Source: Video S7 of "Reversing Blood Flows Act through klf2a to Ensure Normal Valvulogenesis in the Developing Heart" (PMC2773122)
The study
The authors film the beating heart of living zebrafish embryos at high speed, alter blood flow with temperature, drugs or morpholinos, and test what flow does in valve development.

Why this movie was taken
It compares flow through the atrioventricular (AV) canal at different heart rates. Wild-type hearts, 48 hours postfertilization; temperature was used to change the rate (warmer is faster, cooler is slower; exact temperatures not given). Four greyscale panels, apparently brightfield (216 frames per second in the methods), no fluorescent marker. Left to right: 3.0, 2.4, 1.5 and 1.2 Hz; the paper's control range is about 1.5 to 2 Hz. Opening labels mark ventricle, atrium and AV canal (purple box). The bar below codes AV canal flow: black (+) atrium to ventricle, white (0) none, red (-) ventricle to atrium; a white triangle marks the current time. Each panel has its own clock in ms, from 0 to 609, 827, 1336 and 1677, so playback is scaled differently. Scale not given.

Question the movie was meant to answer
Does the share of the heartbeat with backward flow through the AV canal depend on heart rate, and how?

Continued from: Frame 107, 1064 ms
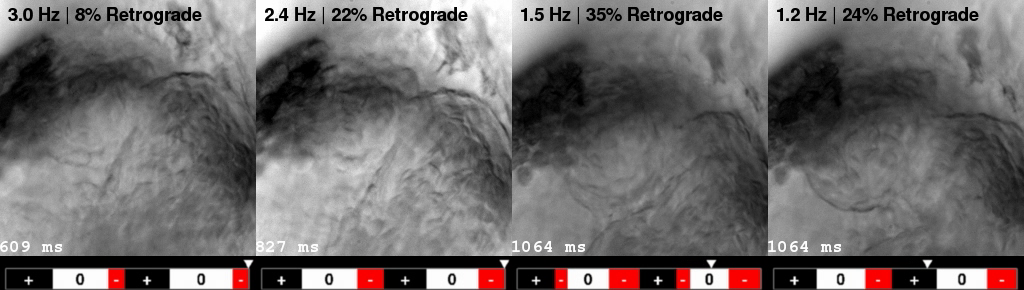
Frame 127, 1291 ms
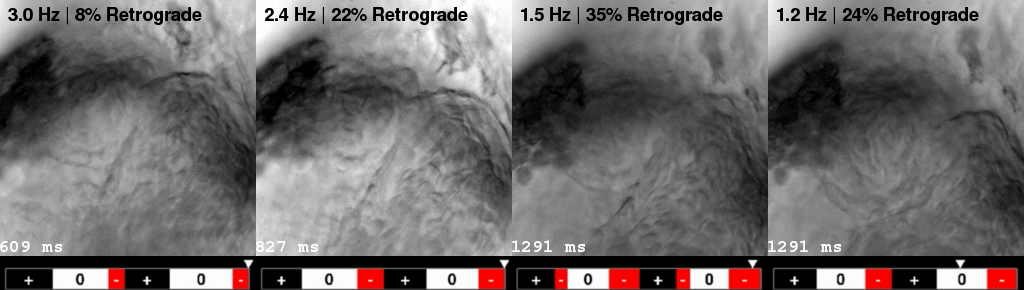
The 1.2 Hz heart finishes its second atrial squeeze, and its canal is scored as shut near 1127 ms with no early reversal, as in the first beat. The outer atrial wall is flattest by about 1141 ms, when the dense contents (probably blood cells) are also most thinned. The wall begins to hump by 1177 ms and arches progressively to 1291 ms as dark contents gather again beneath it, consistent with venous refilling. Atrial relaxation thus becomes visible only after scored closure, whereas at 3.0 and 2.4 Hz it began just before. The lower ventricular wall loses its crisp line by 1141 ms but keeps bowing outward until about 1180 ms, then moves inward while curved streaks fill the chamber. The ventricle is contracting, though its outflow is out of view.

At 1.5 Hz, the atrium refills behind a closed canal until late reversal is scored from about 1161 ms. From about 1180 to 1290 ms the atrial contents again turn and drift away from the canal, while the ventricular wall still moves inward. Both beats therefore show the same visible backflow, as the fold darkens and sharpens. The faster two panels remain frozen.

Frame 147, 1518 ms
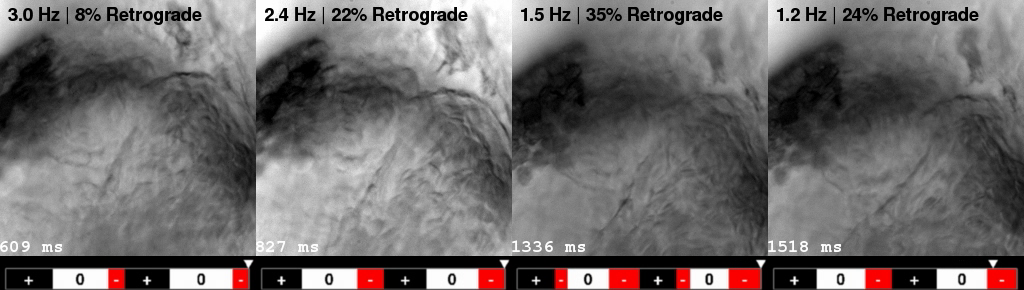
The 1.2 Hz heart refills its atrium behind a scored-shut canal, then enters its second late backflow near 1476 ms, about 350 ms after closure. The outer atrial wall rises steadily throughout the interval. A slanting border between the chambers lengthens, becoming nearly continuous by 1482 ms, as mottled contents, probably blood cells, spread along its atrial side and drift toward the canal. Over the same period the lower ventricular wall moves inward and the curved streaks in the ventricle fade, consistent with ejection, though its outflow cannot be followed. Because most of the border forms before reversal is scored, it reflects filling and ventricular shortening better than backflow.

By the end of the interval the atrial contents have turned and begun to drift away from the canal, about 30 ms after reversal is scored, as they did in the first beat. Late backflow there lasted about 185 ms, or 22% of the beat, close to the labelled 24%. Late backflow therefore keeps lengthening with cooling, but its share appears to level off; the extra early reversal makes 1.5 Hz highest.

The 1.5 Hz recording ended at 1336 ms, still in late reversal; the faster panels remain frozen.

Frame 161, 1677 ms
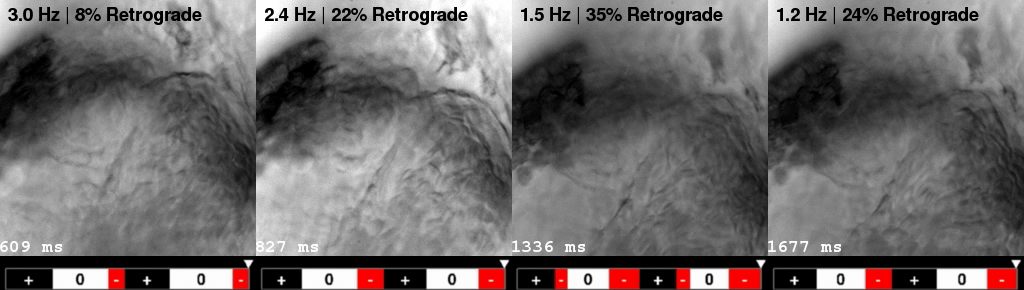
The slowest heart completes its second late backflow, with the canal scored as reversed through the end of the recording. Most of the atrial contents beyond the canal, probably blood cells, drift away from it until about 1620 ms, while the lower ventricular wall moves inward ever more slowly. By about 1645 ms the drift has stalled and the ventricular wall is almost still, so the backward push probably ends as ventricular shortening does. The upper part of the slanting border between the chambers fades, leaving a short dark segment near the inner curve, and the outer atrial wall sharpens into wavy, paired lines as the atrium stays arched and full. In both beats the contents reversed soon after backflow was scored, having drifted toward the canal during refilling, so the score has independent support at this rate.

By the authors' scoring, then, backflow share depends on rate, but not as a straight line: it is smallest at 3.0 Hz, similar at 2.4 and 1.2 Hz, and largest at 1.5 Hz, where early reversal adds to late reversal. Temperature also alters muscle and conduction, and one recording per rate cannot separate these effects.

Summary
At 48 hours the zebrafish atrium fills, then squeezes blood through the AV canal into the ventricle. The canal must then shut by wall squeezing, because mature leaflets are not yet present (known from other work). All four hearts began in scored forward flow. Each atrial wall flattened as its ventricle rounded, by about 41 ms at 3.0 Hz, 86 ms at 2.4 Hz, 141 ms at 1.5 Hz and 186–232 ms at 1.2 Hz. The canal was scored shut from about 117, 137, 275 and 296 ms; the ventricular wall moved inward while the atrium refilled, probably from the veins. Late backflow began near 258, 327, 500 and 636 ms. Only the 1.5 Hz heart also reversed early, at about 205–275 and 875–948 ms. Filling then resumed, and each second beat followed its first. At 1.5 and 1.2 Hz the atrial contents visibly turned and moved away from the canal in late backflow, in both beats; at 2.4 Hz they only faltered, and at 3.0 Hz no reversal could be traced. Ventricular shortening was visible, but its outflow was not.

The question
Partly answered. By the authors' scoring, backflow share depends on rate but not along a straight line: 8, 22, 35 and 24% from 3.0 to 1.2 Hz. The bars show why. Late backflow lengthens with cooling (roughly 40, 90, 170 and 185–200 ms), while its share rises and then levels off near a quarter of the beat; early reversal lifts 1.5 Hz to the top. The 3.0 Hz bar gives about 13%, not 8%. The ventricle offers a likely reason: at 3.0 and 2.4 Hz its wall had almost stopped moving inward when late backflow began, but at 1.5 and 1.2 Hz it kept shortening through most of it. One recording per rate cannot separate rate from temperature, and a control heart in the study's Video S3, beating near 2.4 Hz, is scored at about 35–41% on its bar, so rate alone does not set the share.

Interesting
1. Ventricular filling seems to come in two steps. The atrial wall beside the canal starts to fall about 20, 40, 70 and 150 ms after forward flow resumes, from fastest to slowest, and the ventricular wall starts outward first. Relaxation may draw blood in. Moderately sure, less so at 1.2 Hz, where blood drifts forward for about 90 ms before either wall moves; squeezing out of view could contribute. Test: light-sheet imaging of labelled blood cells with atrial calcium.
2. Early reversal at 1.5 Hz occurs while the atrial wall is low and the ventricular wall still bows outward, and the closed phase is a smaller share there (about 33%, against 41–51%). The canal may close late relative to ventricular contraction. It is not special to 1.5 Hz: all three control hearts in Video S3 are scored with early reversal, including the one near 2.4 Hz, so its absence in the other three hearts here may be the effect to explain. Low to moderate confidence. Test: calcium mapping of canal and ventricle across many hearts, with optogenetic pacing at constant temperature.
3. A line follows the 2.4 Hz atrial wall, and one follows the 1.2 Hz wall, as it falls and rises. It could be endocardium separated from muscle by cardiac jelly, a layer that might help seal the canal. Low confidence. Test: endocardial and myocardial reporters, then hyaluronidase.

